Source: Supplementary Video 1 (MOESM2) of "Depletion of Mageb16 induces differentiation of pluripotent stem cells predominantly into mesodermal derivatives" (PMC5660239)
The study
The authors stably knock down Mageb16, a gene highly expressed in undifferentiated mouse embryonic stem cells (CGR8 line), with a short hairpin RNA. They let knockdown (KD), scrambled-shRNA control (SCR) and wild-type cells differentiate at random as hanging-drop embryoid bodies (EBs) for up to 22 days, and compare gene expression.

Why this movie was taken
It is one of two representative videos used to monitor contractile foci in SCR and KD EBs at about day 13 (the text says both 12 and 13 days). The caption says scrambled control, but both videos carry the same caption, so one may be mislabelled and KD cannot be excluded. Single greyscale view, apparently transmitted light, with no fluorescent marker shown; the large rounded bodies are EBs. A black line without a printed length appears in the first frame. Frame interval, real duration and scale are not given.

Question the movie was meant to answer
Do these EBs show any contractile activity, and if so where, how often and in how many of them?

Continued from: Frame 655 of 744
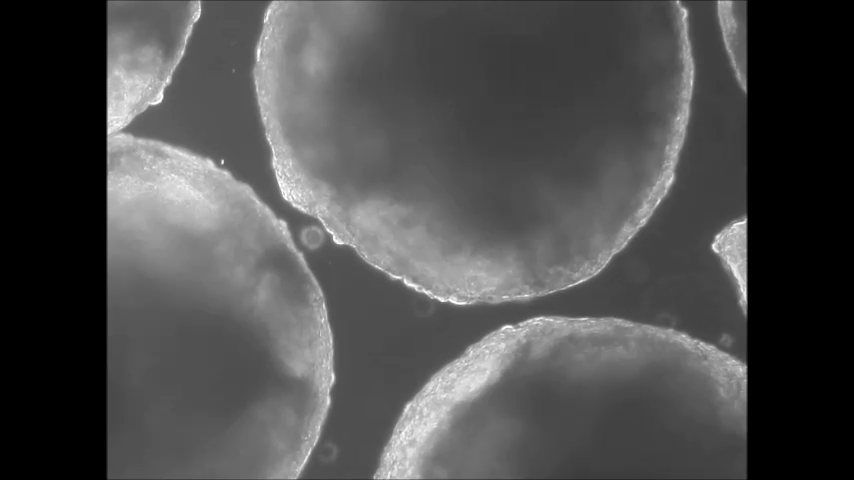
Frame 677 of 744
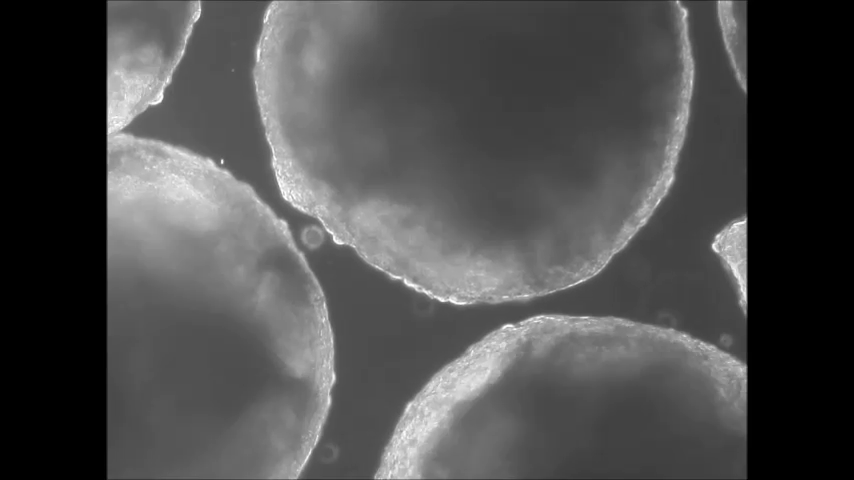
The lower embryoid body relaxes within a few frames of its contraction at frame 655 and then rests, while the central and left bodies each contract once. The central body's whole visible rim jerks away from the lower body at about 673 and is back soon after. Four frames later, at 677, the left body pushes its free flank outward, 32 frames after its previous beat.

The order resembles earlier stretches in which the bodies fire close together by chance, since over longer spans their intervals differ and their beats slide past one another. Excitation would need electrical contact to pass between them, and the central and left bodies are separated by medium in this view. The muscle stays hidden, but a fast jerk, a fast recoil and a pause in each body are what coupled cardiomyocytes produce as calcium rises, is cleared and then stays low.

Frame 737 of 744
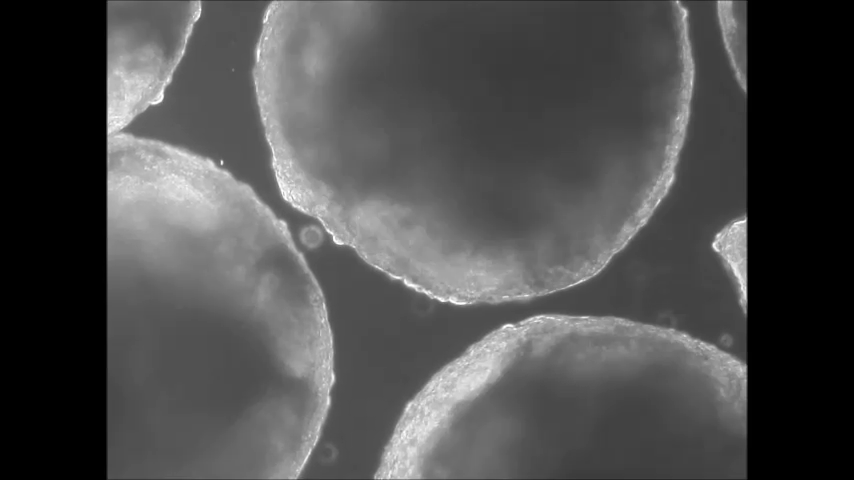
The lower embryoid body beats three more times, at about frames 681, 689 and 715, including a fourth close pair eight frames apart. The left body contracts at about 701 and 731, the central body at about 717, and the left body and its touching neighbour swing together at about 727, after the neighbour's rim edged outward some six frames before. By frame 737 all are relaxing or at rest.

Contractile activity has therefore appeared in most of the bodies in view: clearly in the lower, left and central ones, probably in the left body's neighbour, and occasionally in the body beyond the central one's right flank. The left body is the steadiest, the lower body adds close pairs, and the central body is slower and less regular. The muscle was never seen directly, and the foci may lie in the dense cores or outside the field. With the line uncertain, this one view cannot show how Mageb16 affects cardiac differentiation.

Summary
Embryoid bodies are differentiating balls of embryonic stem cells. In other work, some inner cells become cardiomyocytes: pacemaker-like cells excite coupled neighbours, calcium makes sarcomeres shorten, and the patch relaxes as calcium is cleared. Here most of the six partly visible bodies twitch repeatedly, each on its own timing. The lower body jerks about 29 times, drawing its upper margin away from the central body and pushing its left flank outward. The left body pushes its free flank outward about 28 times, and the central body's whole visible rim jerks about 20 times. The left body and the neighbour it touches also swing together about 12 times, usually after the neighbour's rim has edged outward some six frames before. The movements are tiny, at most about 0.4% of the central body's diameter, and most recover within a few frames; the shared swing relaxes more slowly. Independent foci probably drive these walls. Real durations are unknown.

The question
The movie answers this well for presence and pattern. Contractile activity is clear in three bodies (lower, left, central), probable in the left body's touching neighbour, and occasional in the body beyond the central one's right flank, with jerks near frames 103, 201, 409 and 519. The cut-off tissue at the field's edge shows no convincing rhythm. The lower body beats about every 26 frames, with four close pairs 8 to 10 frames apart (127/137, 213/221, 389/397, 681/689); the left body every 22 to 34 frames, the steadiest; the central body about every 38, irregularly. Frames 121, 253 and 677 show the left body contracted, 105, 327 and 545 the central body, and 71, 137, 361, 527 and 655 the lower body, while other outlines mostly hold. That independence rules out stage shake as the main cause; in the companion movie, by contrast, the bodies and the medium shake together. The foci themselves were not seen. Beats per minute, cell identity and any effect of Mageb16 stay unresolved.

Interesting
1. The lower body fires close pairs amid an otherwise fairly steady cycle, while the left body does not. A second focus or early extra beats could explain this. The pairs are clear, their cause a guess. Calcium imaging of the whole body would show one or two starting sites, and blebbistatin would stop the movement but not the calcium signal if myosin drives the wall.

2. The left body makes two movements: its own regular outward push and a slower swing shared with its touching neighbour, whose rim usually moves first. Force probably crosses the contact without excitation doing so. Confidence is moderate. Separating the two bodies should leave the push and abolish the swing in the left body.

3. The lower and left bodies both lengthen their cycle in the second half, from about 24 to 28 frames to about 32 to 36, before partly speeding up. Cooling on the microscope could slow both, but nothing records temperature. Recording at controlled temperatures, with troponin T staining afterwards, would test this and show whether the muscle is cardiac.

